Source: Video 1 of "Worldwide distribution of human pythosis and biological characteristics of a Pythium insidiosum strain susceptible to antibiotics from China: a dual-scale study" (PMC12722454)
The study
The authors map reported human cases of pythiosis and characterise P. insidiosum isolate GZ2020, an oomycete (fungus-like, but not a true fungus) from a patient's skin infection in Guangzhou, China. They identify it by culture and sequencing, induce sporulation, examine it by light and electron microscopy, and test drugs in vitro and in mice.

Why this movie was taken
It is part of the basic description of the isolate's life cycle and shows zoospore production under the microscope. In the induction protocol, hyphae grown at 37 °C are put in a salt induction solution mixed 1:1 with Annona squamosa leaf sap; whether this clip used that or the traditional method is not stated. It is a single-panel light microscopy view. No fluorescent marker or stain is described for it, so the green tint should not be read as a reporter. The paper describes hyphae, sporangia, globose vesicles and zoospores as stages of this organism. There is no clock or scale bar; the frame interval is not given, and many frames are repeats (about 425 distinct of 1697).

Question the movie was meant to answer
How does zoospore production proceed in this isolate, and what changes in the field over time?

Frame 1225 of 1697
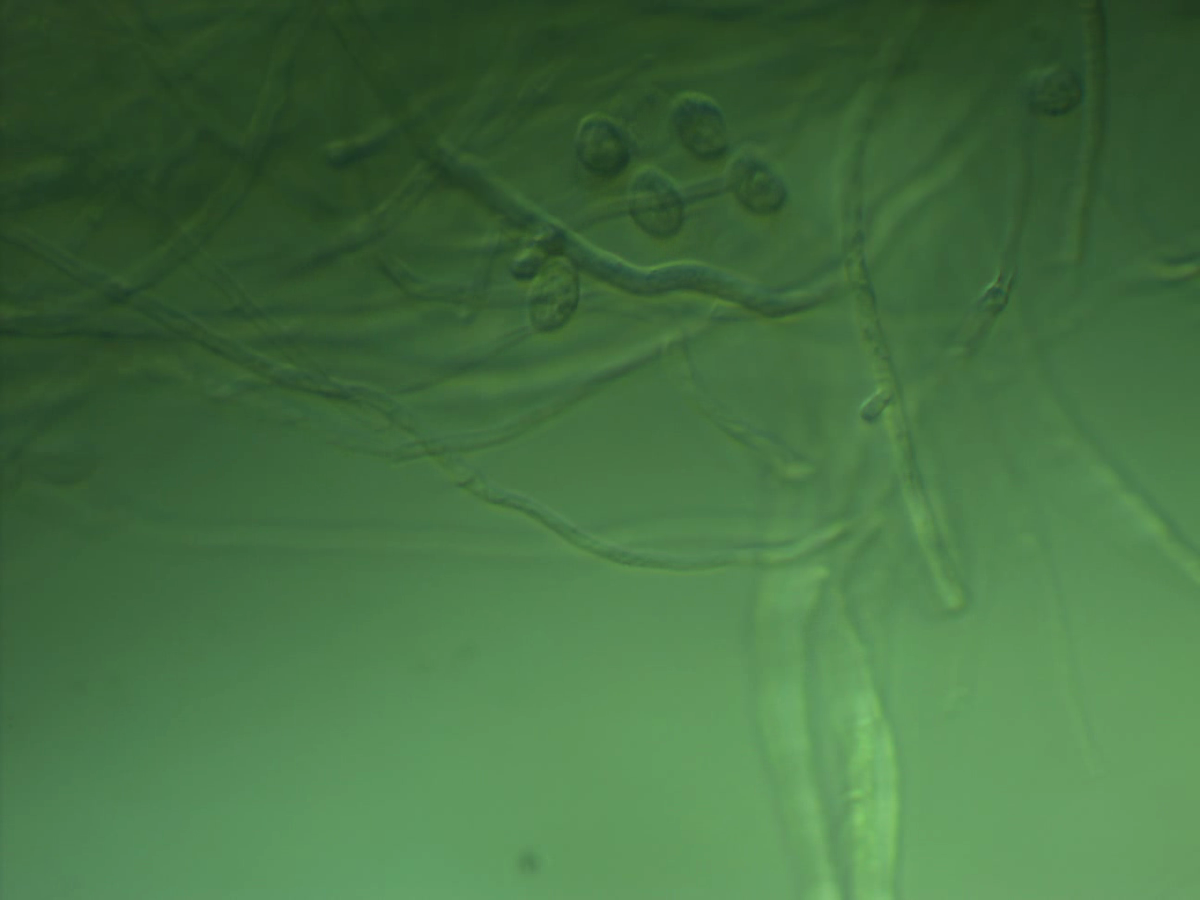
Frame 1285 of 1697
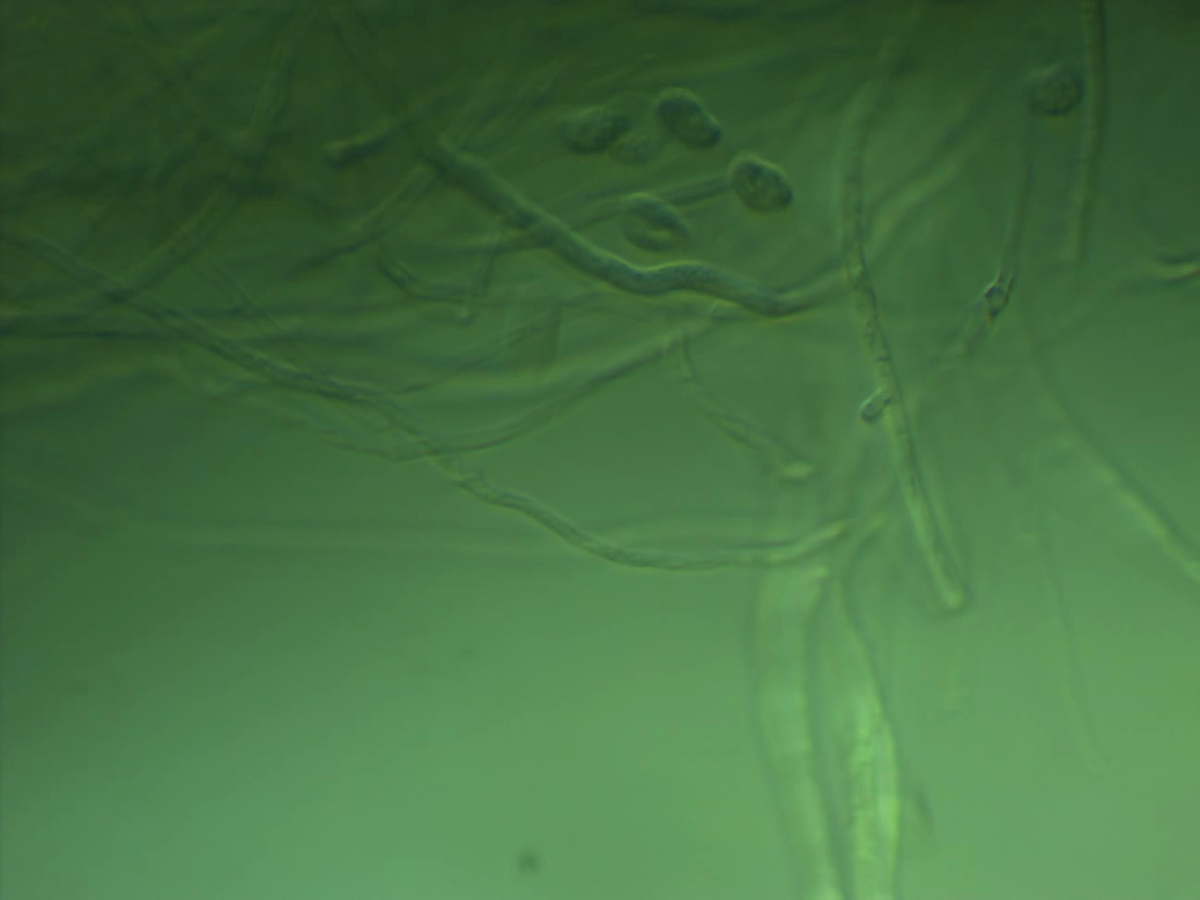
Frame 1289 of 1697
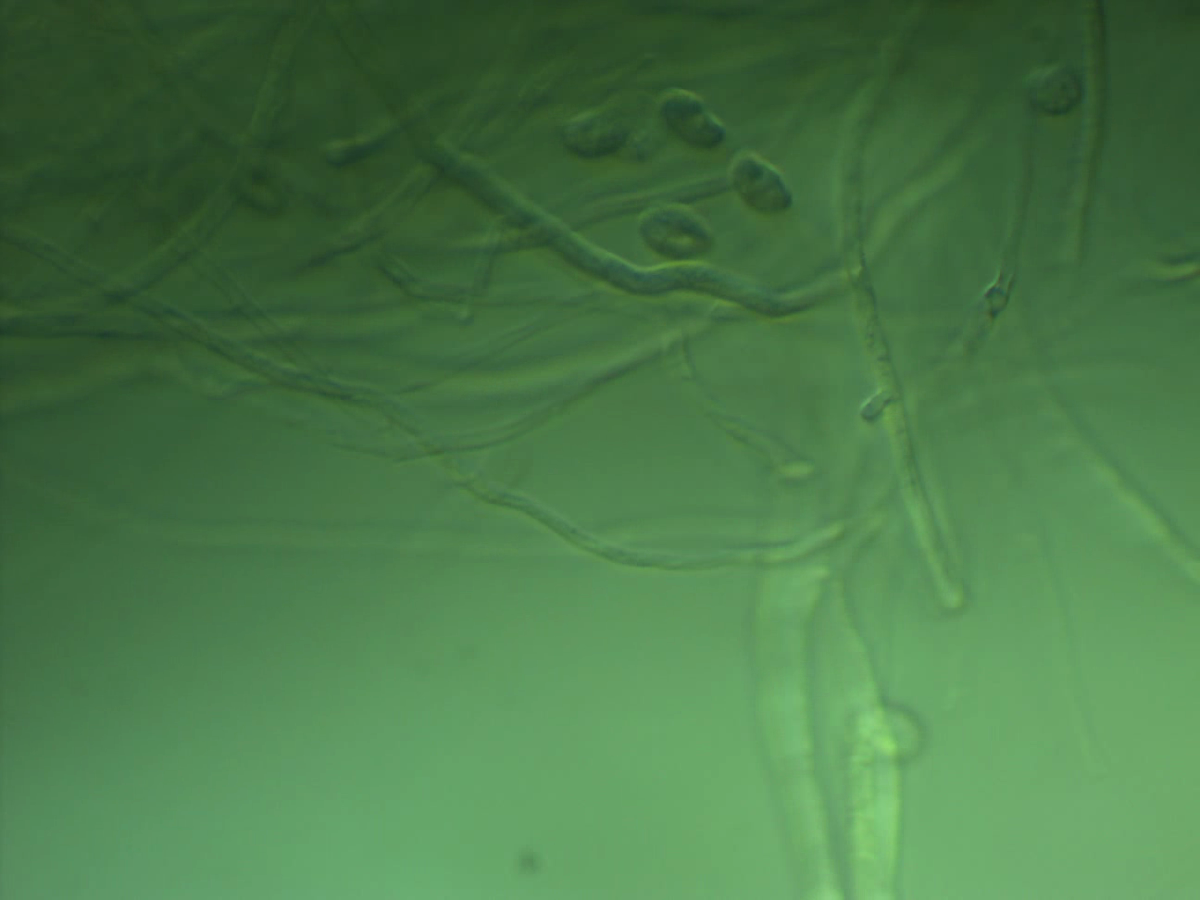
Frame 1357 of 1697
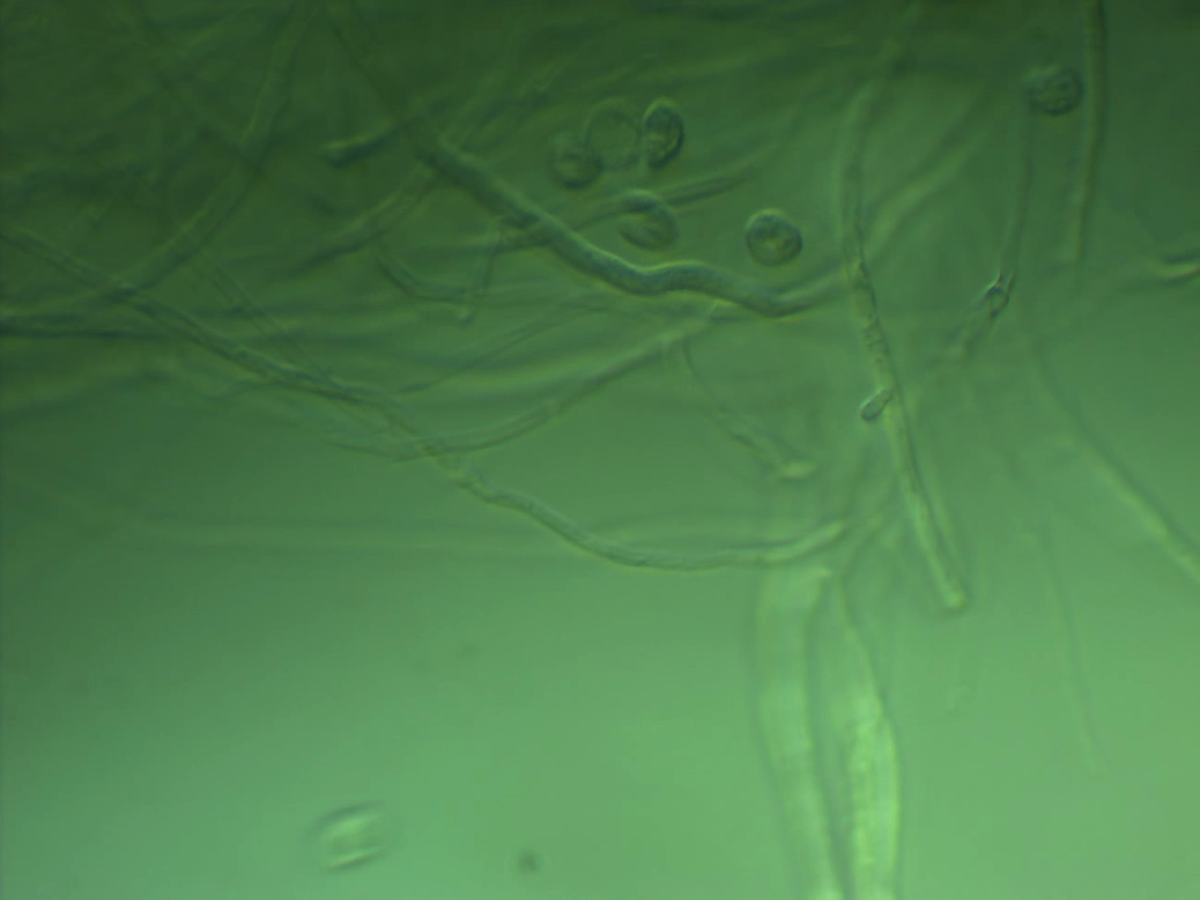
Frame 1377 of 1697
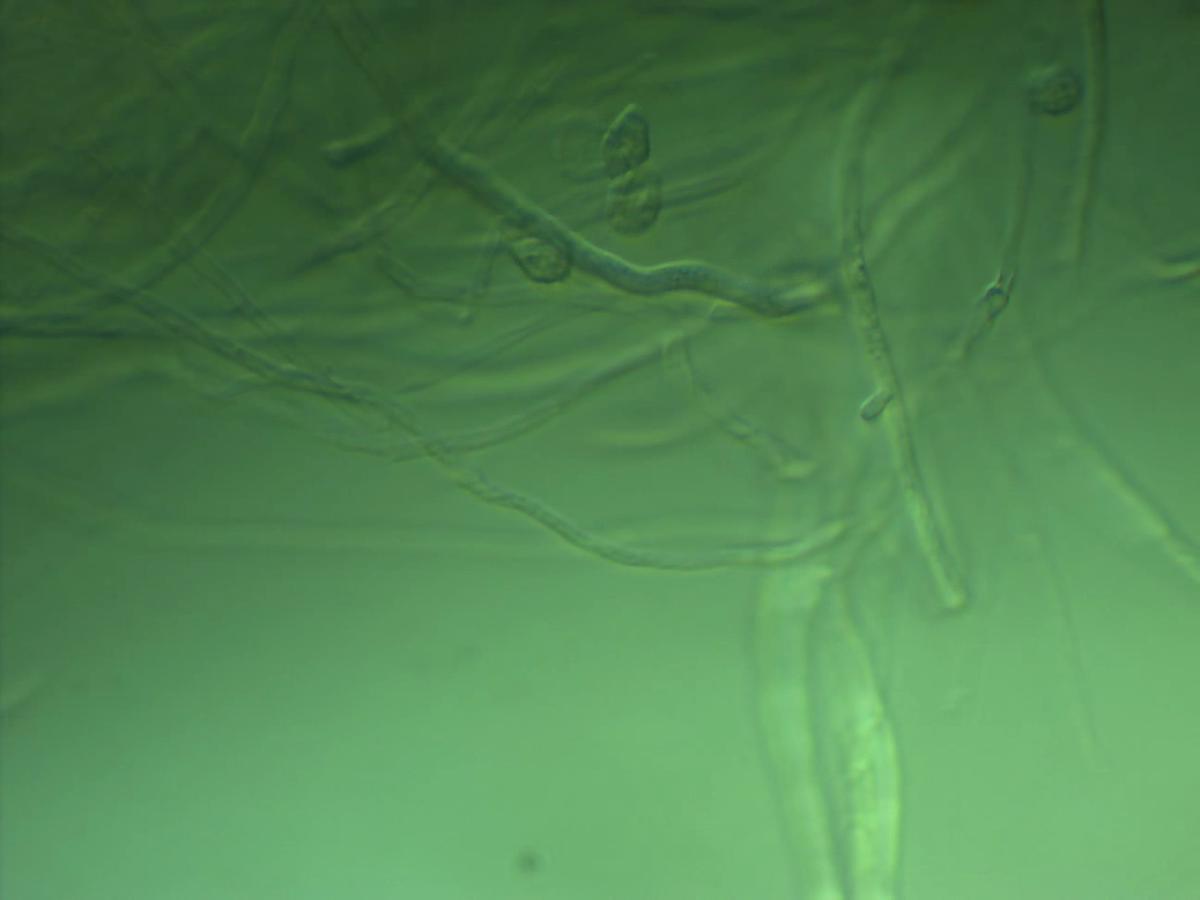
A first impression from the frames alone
Late zoospores repeatedly surface at nearly the same spot across the central hypha before leaving. Seen: in the sampled frames a late spore sits just across the central hypha, near the same stretch of it, at 1225, 1377, 1406 and 1600. At 1260 one sits a little farther out on that side. The notes follow blurred crossings there around 1212-1225, 1279-1285, 1357-1377 and 1594-1615. The summary mentions a shared route mainly for the last two cells, but the pattern looks broader. Inference: residual envelope may have a persistent opening on this side, or the hypha may form a lip or corridor that spores follow. Alternatives are that this side simply had the most free space, or that spores were drawn along the hyphal surface. The earliest suspected losses were at another edge of the brood, so a single gate for all spores is unlikely.

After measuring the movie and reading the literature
Last spores leave through one gap beside hypha
In one filmed brood of the water mould Pythium insidiosum, six of the last seven swimming spores to leave crossed an adjoining filament at the same short stretch, and three of those six then lingered where the other half of the brood had been; why is untested.

What could not be tested comes first: whether an envelope, depth geometry or the hyphal surface causes the pattern. That needs a dye, depth stacks and more broods. The search for an envelope outline came out negative, and the paper's other movie has no brood release. Everything below is one brood.

The first reader's observation holds. When few zoospores remain, seven depart after frame 1195. Six of seven cross the central hypha at the same short stretch on its left; one of seven leaves over the right end at 1357-1378. A faint round body stays behind.

The clustering is not simply where spores happened to sit. Above the hypha, the left, middle and right stretches were occupied 0.22, 0.20 and 0.27 of the time; below it 0.166, 0.006 and 0.000. The balance above depends on threshold: at the loosest setting the left was favoured, at the strictest it was disfavoured. The near-absence below the middle and right held at all four thresholds, at 0.015 or less. Most of the hypha therefore acted as a barrier. Drift was 2-3 px at most.

The spot need not be a hole in the outer envelope. The brood first lay across the hypha on both sides. By about frame 860 its halves were joined only at this left stretch, and the lower half filled the area where late spores later surface. That half had largely emptied by about 1177-1186. Afterwards three of six crossing spores lingered there, one from 1372 to 1441. One paused mainly at the hypha's edge and two hardly paused. Outer exits are incompletely traced and do not prove a single gate: some spores were last seen lower left, one was heading lower right, and others simply vanish. No return was seen, though overlaps at 1219-1234 leave a brief one possible.

My preferred reading, movement through a surviving bridge between two loosely confined halves, is an inference at about 45%. A purely geometric gap where a second hypha meets the first is nearly as good. Following the hyphal surface is less likely, because spores crossed it.

The source paper says only that zoospores broke the vesicle wall; Figure 5 contains an uncommented snapshot. The nearest other opened papers describe zoospore production, not exit routes. What is left as new is a small, well-localised pattern in one brood, most likely set by how it lay across a hypha.

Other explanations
(1) Geometry only, no envelope (about 35%). The hypha and a thinner one meeting it near (540,235) leave one gap in depth that tumbling spores find. For: the crossing is at that junction. Against: it does not by itself explain lingering in 3 of 6. Depth was not measurable.
(2) A fixed hole in the outer envelope at the hypha (about 8%). For: clustering. Against: the landing zone lies inside the old brood footprint, and 1 of 7 left elsewhere.
(3) Spores guided along or sticking to the hypha (about 10%). For: A and E rested against it (1201-1231, 1372-1399). Against: they crossed rather than followed it, and B and E later rested about 100 px or more away.
(4) Coincidence: unlikely but not dismissed; one brood, six non-independent events, test chosen after the fact.

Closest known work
Nearest opened: PMC12722454 (source, passages). Same movie, reports vesicle breakage and release. Left as new: only that 6 of the last 7 departures in this brood share one crossing stretch. 
PMC7160450 (opened, passages): P. insidiosum zoosporangium with up to 40 motile zoospores, swimming about 25 min; nothing on exit site. 
PMC11390559 (opened, passages): zoospore induction in P. insidiosum; nothing on route. 
PMC9500583 (opened, passages): Phytophthora/Peronophythora spore review; passages returned do not describe exit order or site. 
PMC11554144 and PMC9068220 (abstracts only, not opened): Phytophthora run-and-tumble swimming and turning, compatible with random search for a gap; not about release from a brood. 
Nine searches found no description of a shared late passage. Classical Pythium monographs were not available, so novelty is not established.

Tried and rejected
Envelope outline in median and difference images: none seen; weak negative. First activity-map script gave no output, rerun smaller. Exit-angle statistics against a uniform boundary: not run, because outer exits of several spores cannot be traced. My earlier statement that most spores lingered was too broad: it is 3 of 6. My earlier statement that spores left toward lower left is narrowed to those traced. Equal occupancy above the hypha depends on threshold. No physical speeds or sizes: the frame interval is unknown, and the Figure 5 scale bar disagrees with spore sizes in Figure 6.

